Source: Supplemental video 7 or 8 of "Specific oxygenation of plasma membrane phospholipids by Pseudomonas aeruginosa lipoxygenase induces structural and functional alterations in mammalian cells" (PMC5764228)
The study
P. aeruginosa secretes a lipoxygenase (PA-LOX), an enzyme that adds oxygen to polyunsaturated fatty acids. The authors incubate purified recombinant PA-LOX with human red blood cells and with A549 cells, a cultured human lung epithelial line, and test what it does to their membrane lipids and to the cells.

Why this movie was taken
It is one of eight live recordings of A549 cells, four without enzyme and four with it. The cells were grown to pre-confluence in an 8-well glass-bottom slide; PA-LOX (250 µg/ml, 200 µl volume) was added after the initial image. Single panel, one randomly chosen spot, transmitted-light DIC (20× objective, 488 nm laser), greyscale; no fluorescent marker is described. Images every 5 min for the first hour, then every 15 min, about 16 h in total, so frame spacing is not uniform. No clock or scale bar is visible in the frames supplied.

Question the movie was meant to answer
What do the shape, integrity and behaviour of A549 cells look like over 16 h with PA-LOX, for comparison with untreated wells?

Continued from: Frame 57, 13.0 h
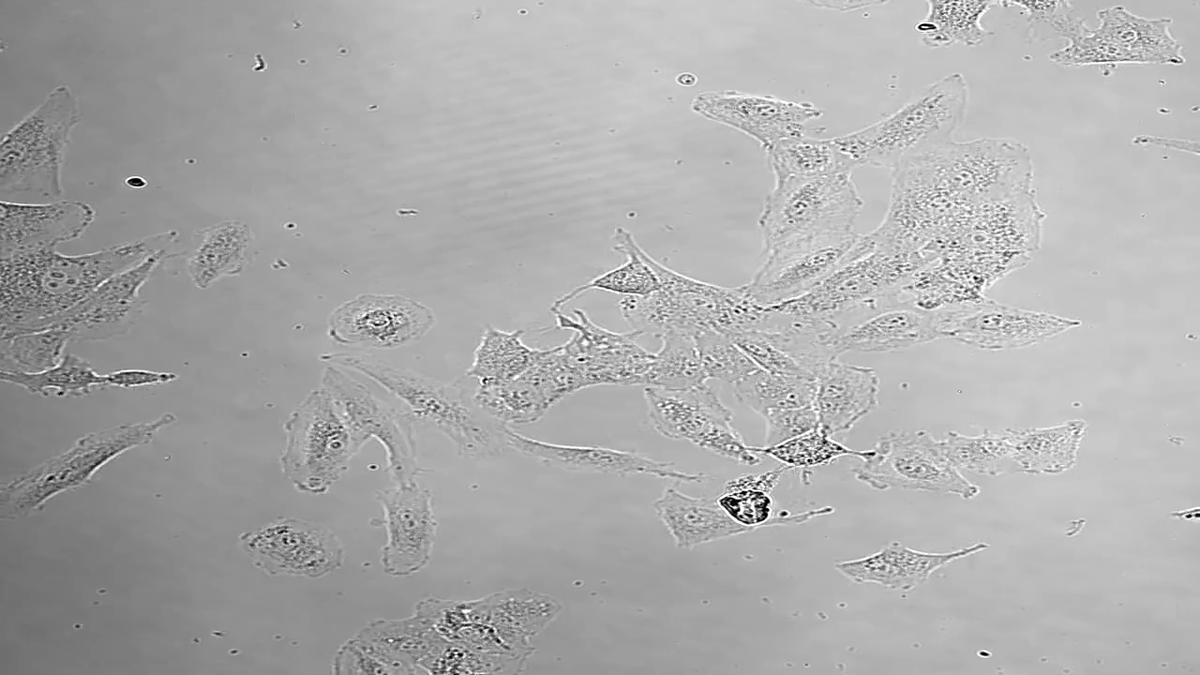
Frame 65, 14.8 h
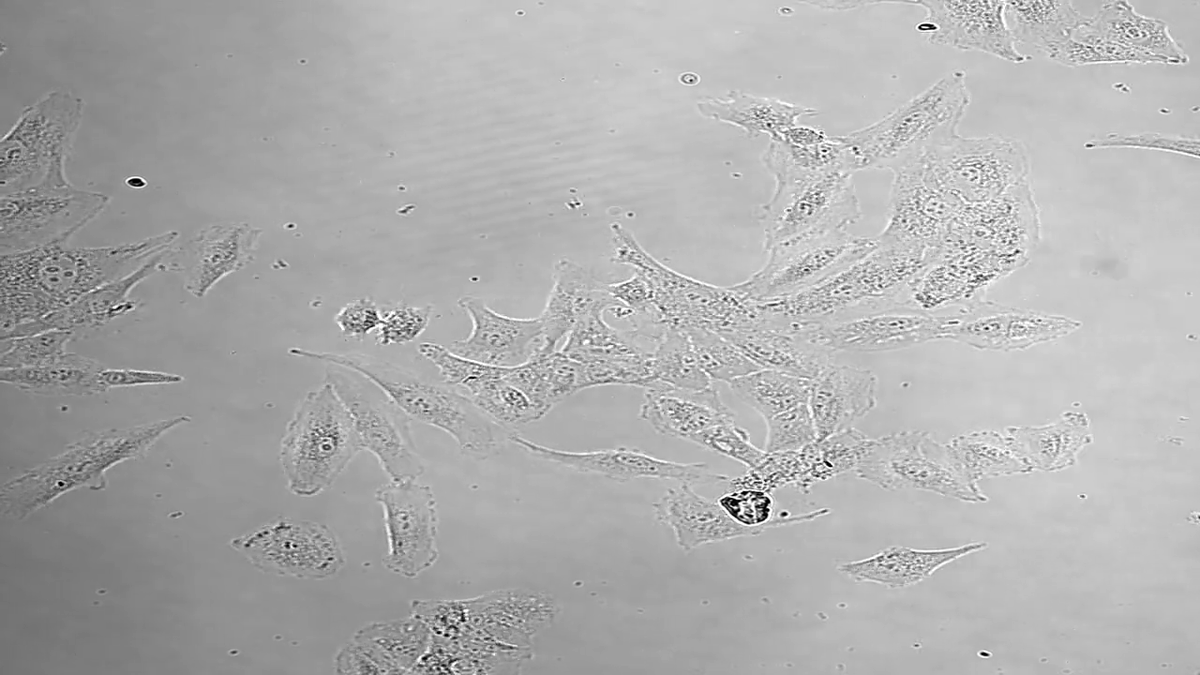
A549 cells are still completing mitosis nearly 14 h into PA-LOX. The contracted cell at the island's upper peak splits by 13.2 h, so that contraction was mitotic entry rather than stress. One daughter flattens into a broad sheet by 13.7 h, while the other stays small and angular, probably because it regains adhesion more slowly. The cell above the dark mass respreads into thin, granular material by 13.5–13.7 h; division is likely, but its cleavage is not resolved.

The island's left-tip cell forms two bodies by 13.5 h, which send out spiky processes, reattach and spread. In the upper group, a flat cell contracts by 14.1 h, separates by 14.6 h and is already flattening by 14.8 h.

The isolated round cell, compact and granular since the start, becomes a smooth sphere by 14.1 h, constricts by 14.6 h and leaves two rough-surfaced bodies by 14.8 h. Its earlier compact shape therefore did not stop it attempting division. Cytokinesis fits this sequence, and cortical blebbing is common in late cytokinesis in other cells, but respreading is needed to exclude death. A slender cell also crawls into the field from its right edge, so migration continues. Elsewhere, cells remain attached without general lysis.

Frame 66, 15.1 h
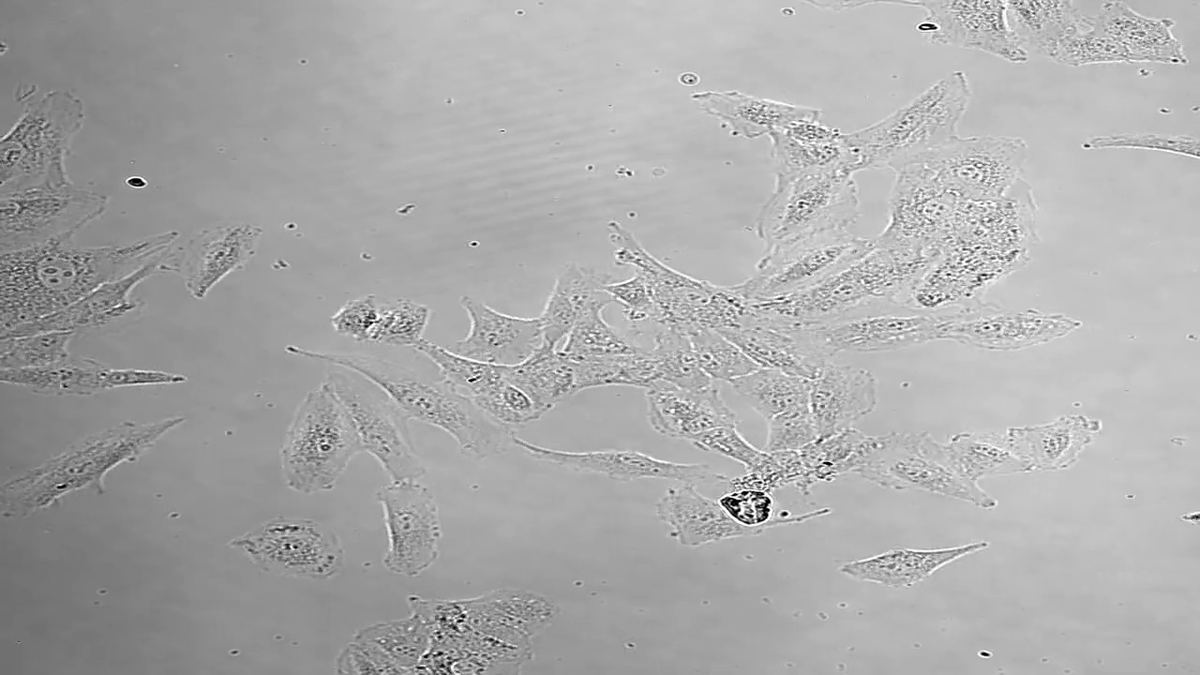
The two rough-surfaced bodies left by the isolated cell are now respreading, which strongly supports cytokinesis and makes death unlikely. In about 15 minutes they go from knobbly and compact to broader, flatter, granular cells with thin margins, still touching each other. Their earlier roughness was therefore probably the cortical blebbing of late division, settling as actin-based spreading and adhesion resume. The recently divided pair in the upper group also continues to flatten: its spiky outer daughter fills out into a smoother, longer cell.

At the lower right of the island, the outermost cell pushes its lobed edge further into open space and the cell behind it lengthens its pointed tip, so local protrusion continues. The other cells barely change. After about 14 h in PA-LOX, these cells can still rebuild adhesions after mitosis, and no general lysis is visible.

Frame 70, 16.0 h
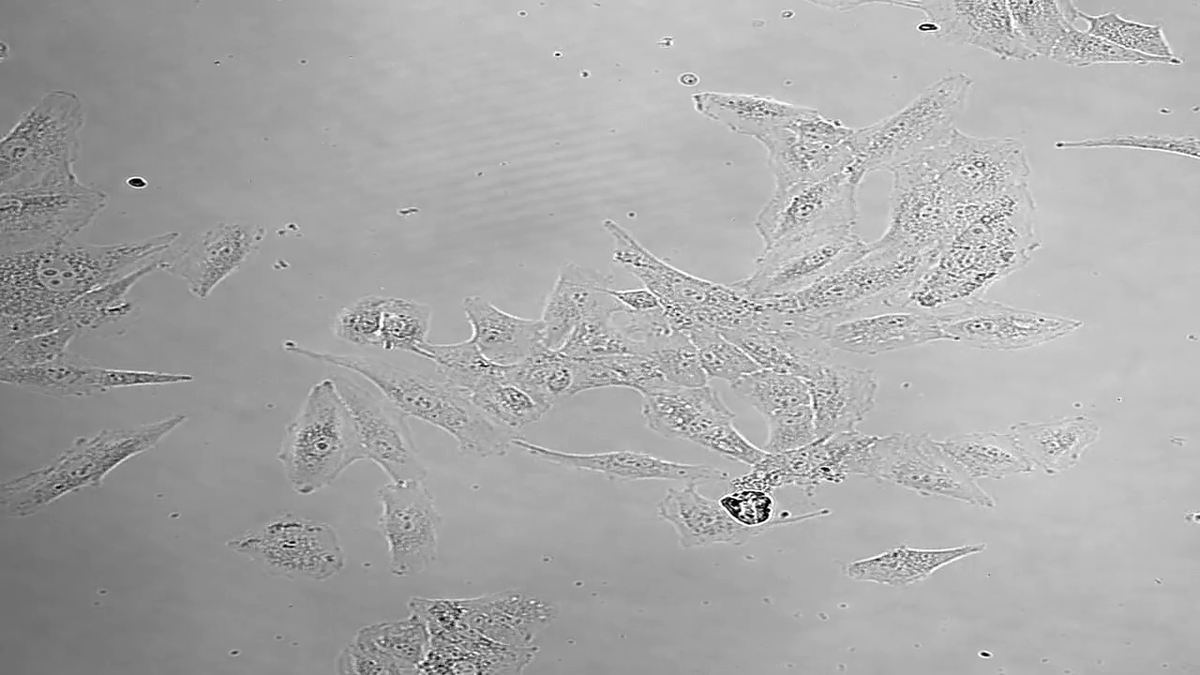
A549 cells finish the recording still attached and remodelling. The newly divided pair beside the island's left tip spreads from granular, knobbly bodies into smoother, thin-edged cells pressed along a shared border, so the reading of cytokinesis rather than death holds. In the upper group, the spiky outer daughter also smooths and fills out, consistent with actin-driven spreading. The small angular daughter at the island's upper peak remains compact, so it recovers unusually slowly, for reasons unclear here.

At the upper-right edge, a flat cell draws in abruptly after 15.8 h, opening a gap against its neighbour but keeping narrow attachments. It may be entering mitosis, although ordinary retraction or stress contraction remains possible as the recording ends.

Across the whole exposure, about 15 h at the true frame spacing, PA-LOX causes no general lysis or detachment visible in this field. Antioxidant repair or limited enzyme access to intact membranes could explain this, and DIC cannot distinguish them. In infection, PA-LOX-bearing P. aeruginosa drives ferroptosis while also causing loss of host GPX4 (PMC8876480). Purified enzyme probably lacks that second hit, which is a guess this movie cannot test. Lipid oxidation or slowed division is not excluded.

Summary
A549 cells hold their shape through a balance of actin protrusion, contractile tension, adhesion to glass and neighbours, and an intact membrane. PA-LOX can oxygenate fatty acids in that membrane, so failing repair could show as swelling, blebbing, detachment or lysis. The label times spread frames evenly, but images are about 5 min apart up to the 3.0 h label and 15 min apart afterwards, so the real exposure is about 15 h. At 0 h the cells form a flat, loosely connected island with smaller groups. At 0.7 h they keep their volume and remodel their edges. From 1.6 h, individual cells draw in, round, split and respread; the first division takes about 25 real minutes from contraction to separation, and its daughters are thin by 3.2–3.5 h. Divisions cluster at about 7–9 h and continue to the end, with an isolated, initially compact cell splitting at 14.6 h and its daughters spreading by 16 h. Single cells crawl, retract tails and reverse polarity, and neighbours protrude into space freed by rounding cells. Contacts open and partly reform, so the island becomes more branched. Most cells finish attached and mobile, without general lysis.

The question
In this PA-LOX-treated well, most A549 cells remain flat, attached and intact throughout. They migrate, divide and respread, although many become more elongated and gaps shift within the island. Comparing 0.0 h with 9.3, 13.0 and 16.0 h shows preserved attachment; 2.8–3.5 h and 14.6–16.0 h show completed divisions. The movie answers the descriptive question clearly for this field. Two wells that the set's numbering makes untreated show the same behaviour: cells draw in on tethers, split and respread within a few frames, and in one of them divisions also cluster. A third such well is nearly motionless, so wells differ for reasons other than enzyme. No PA-LOX effect is therefore visible by eye, but division rate, motility and contact strength were not compared quantitatively. DIC also cannot show whether enzyme reached the membrane or lipids were oxidized, so resistance and lack of access look the same.

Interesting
First, broad cells in the left part of the island at 0.0 h give way to elongated cells with looser contacts by 9.3–16.0 h. The change is clear but its cause is not: migration, division or weakened junctions could explain it, and the divisions and the neighbouring cell's stretching are visible contributors. Blinded shape tracking against untreated and inactive-enzyme wells, with E-cadherin staining, would test this.

Second, sister cells recover unequally. The small angular daughter at the island's upper peak, born about 13.2 h, stays compact at 16.0 h while its sister spread by 13.7 h. Unequal size, inherited adhesions or damage are possible; I am confident of the delay, not the cause. Volume imaging and paxillin-labelled lineages could separate these.

Third, the dark mass stays with a cell that very probably divides by 9.3 h and a daughter remains beside it at 16.0 h. It may be adherent or engulfed remains rather than that cell's own death; this is tentative. Confocal membrane and lysosome labelling would show whether it is internal.

